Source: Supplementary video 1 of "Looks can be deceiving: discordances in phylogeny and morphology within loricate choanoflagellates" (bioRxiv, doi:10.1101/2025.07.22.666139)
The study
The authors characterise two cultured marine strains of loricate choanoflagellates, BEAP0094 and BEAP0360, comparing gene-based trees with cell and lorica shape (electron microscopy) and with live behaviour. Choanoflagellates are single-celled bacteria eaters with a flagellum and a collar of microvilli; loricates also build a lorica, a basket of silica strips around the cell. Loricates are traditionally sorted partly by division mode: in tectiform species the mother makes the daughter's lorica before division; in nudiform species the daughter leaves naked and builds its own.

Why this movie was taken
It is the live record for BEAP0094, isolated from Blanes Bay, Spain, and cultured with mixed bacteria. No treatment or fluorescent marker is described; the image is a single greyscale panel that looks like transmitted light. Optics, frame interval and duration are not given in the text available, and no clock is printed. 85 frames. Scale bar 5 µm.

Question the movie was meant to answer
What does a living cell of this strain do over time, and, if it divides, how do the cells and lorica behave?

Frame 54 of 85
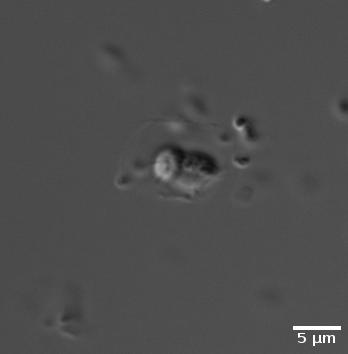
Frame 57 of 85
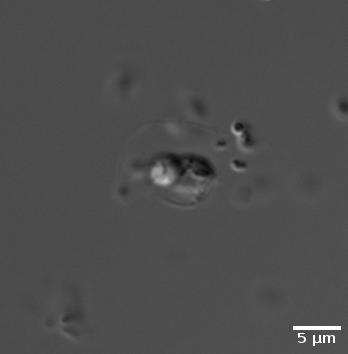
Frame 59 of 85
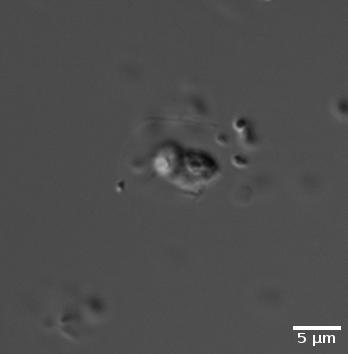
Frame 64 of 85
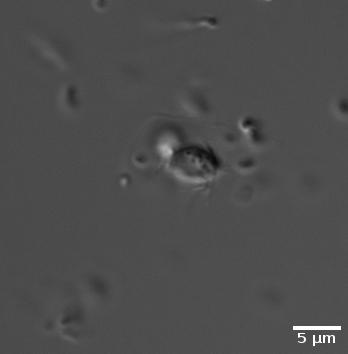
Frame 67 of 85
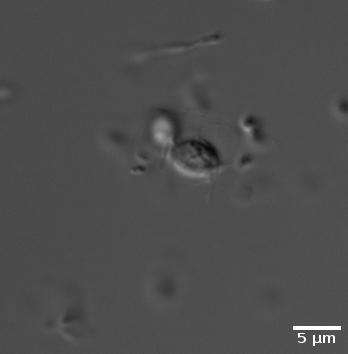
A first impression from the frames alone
Sisters of similar starting size take on different forms: one a pointed spindle, the other a bare rounded cell. Just after cleavage both sisters are rounded. From about frame 49 the granular sister tapers, and it remains a spindle through large swings and focus changes. Its partner returns to round or oval each time it is sharp (frames 78-83) and shows no strips on its surface. A lasting shape difference inside one shared basket suggests that one sister keeps the resident form while the other becomes a juvenile ready to disperse. A naked round juvenile would fit nudiform division. The alternative is that the spindle is moulded by strips that it owns, as a tectiform daughter might be. Neither sister is seen leaving, so fate is inferred.

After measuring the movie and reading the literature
The spindle sister is the departing, strip-carrying daughter
In the one division filmed, one sister of a basket-building single cell becomes pointed while the other stays rounded, and the authors' own figure of that cell shows the pointed one is the daughter that takes up silica strips made in advance by its mother and then leaves.

What could not be tested comes first. Only one division of this strain is supplied (1 of 1), the file appears to stop before either sister leaves, and no label identifies silica. Who leaves therefore rests on the authors' stills of the same cell.

Loricate choanoflagellates live in a basket of silica strips. In tectiform species the mother makes the daughter's strips before dividing; in nudiform species the daughter leaves bare. The first reader saw the sisters differ in shape and suggested that the pointed one keeps the old home while the round, bare one prepares to leave.

The shape difference is real. The granular sister is round at frame 42, about 4.1 by 4.3 um, and about 5.6 by 3.8 um and pointed at frame 80. The plain sister is about 3.0 by 3.9 um at frame 78, without a point (hand calipers). The two differ in 6 of 6 frames where both are sharp. Automatic outlines did not reproduce this and in places ranked the plain cell as longer, but they visibly spill between the cells. Two details need correcting: the taper starts at about frames 44-48, and the granular sister is larger from cleavage on.

The interpretation is the wrong way round. A comb-like band lies under the mother before she divides, and the granular sister moves onto it (by eye). A test for a second line outside the cell edge found one beside the spindle in 3 of 6 sharp frames (81-83), beside the plain cell in 0 of 6 and in empty background in 0 of 18. Frames 78-80 were negative, and different flanks had to be sampled, so this is modest support.

The source paper settles it. Its text calls the division tectiform and cites this video. Supplementary Figure 1 shows costae beneath the mother, the daughter retrieving them and entering its lorica, then the daughter outside the maternal basket at 26:28 and migrating at 30:51. The arrows for the daughter lorica are at the spindle and then at the departing cell. By 26:28 the mother is an elongate oval too, so its roundness does not last.

The other movie, of a nudiform strain, is a contrast in one division: a smooth sphere sits beside an elongate sister and is gone by frame 280.

In Diaphanoeca grandis and its family the same roles are already described: the daughter carries parental strips out and the mother stays. What is added here is a few measurements on one cell. Whether the point is moulded by strips or made by the daughter itself is untested.

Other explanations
1. Round sister is the naked dispersing juvenile and the spindle the resident (nudiform). About 1%. Against: the authors' annotated stills show the other cell leaving with a lorica (1 of 1). For: round sister looks bare, 0 of 6 frames with lines, but a mother that stays would look the same.
2. Tectiform daughter moulded by its own strips (first reader's alternative). Its identity is right; moulding is untested.
3. Round sister is an equally elongated cell seen end-on. Not fully excluded, since there is no z-stack: it is mildly oval (1.2-1.3) when sharp and at 26:28 is itself an elongate oval. Its roundness is therefore a passing state or partly tilt. This does not change which sister leaves.
4. Focus artefact. Against: the shapes differ in 6 of 6 frames where both are sharp.

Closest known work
Source preprint 10.1101/2025.07.22.666139, opened: same cell, same event, already explained; only the shape numbers and taper timing are added here.
PMC6787020 (Diaphanoeca grandis, 2019), passages opened: states that in Stephanoecidae the strips for the daughter are made by the parent before division and carried on the daughter's surface as it leaves, while the mother protoplast stays. Same roles; different species; in the passages read it gives stage timing, not sister shape. It cites Leadbeater 1979 and Leadbeater & Cheng 2010, which were not opened.
PMC5046948 (germanium and loricae): search result only, not opened.

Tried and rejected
Two automatic outlines of shape over time: rejected because they visibly swap shading between cells or catch bacteria; several of their ratios went against the finding and are reported above. Line test beside each cell: kept, but positive in only 3 of 6 frames. Focus artefact: rejected from frames 78-83. Splices: mean frame-to-frame change is 0.9-1.6 grey levels up to about frame 69 with no isolated jump in the taper window, then up to 3.0 with visible motion of cells and debris.

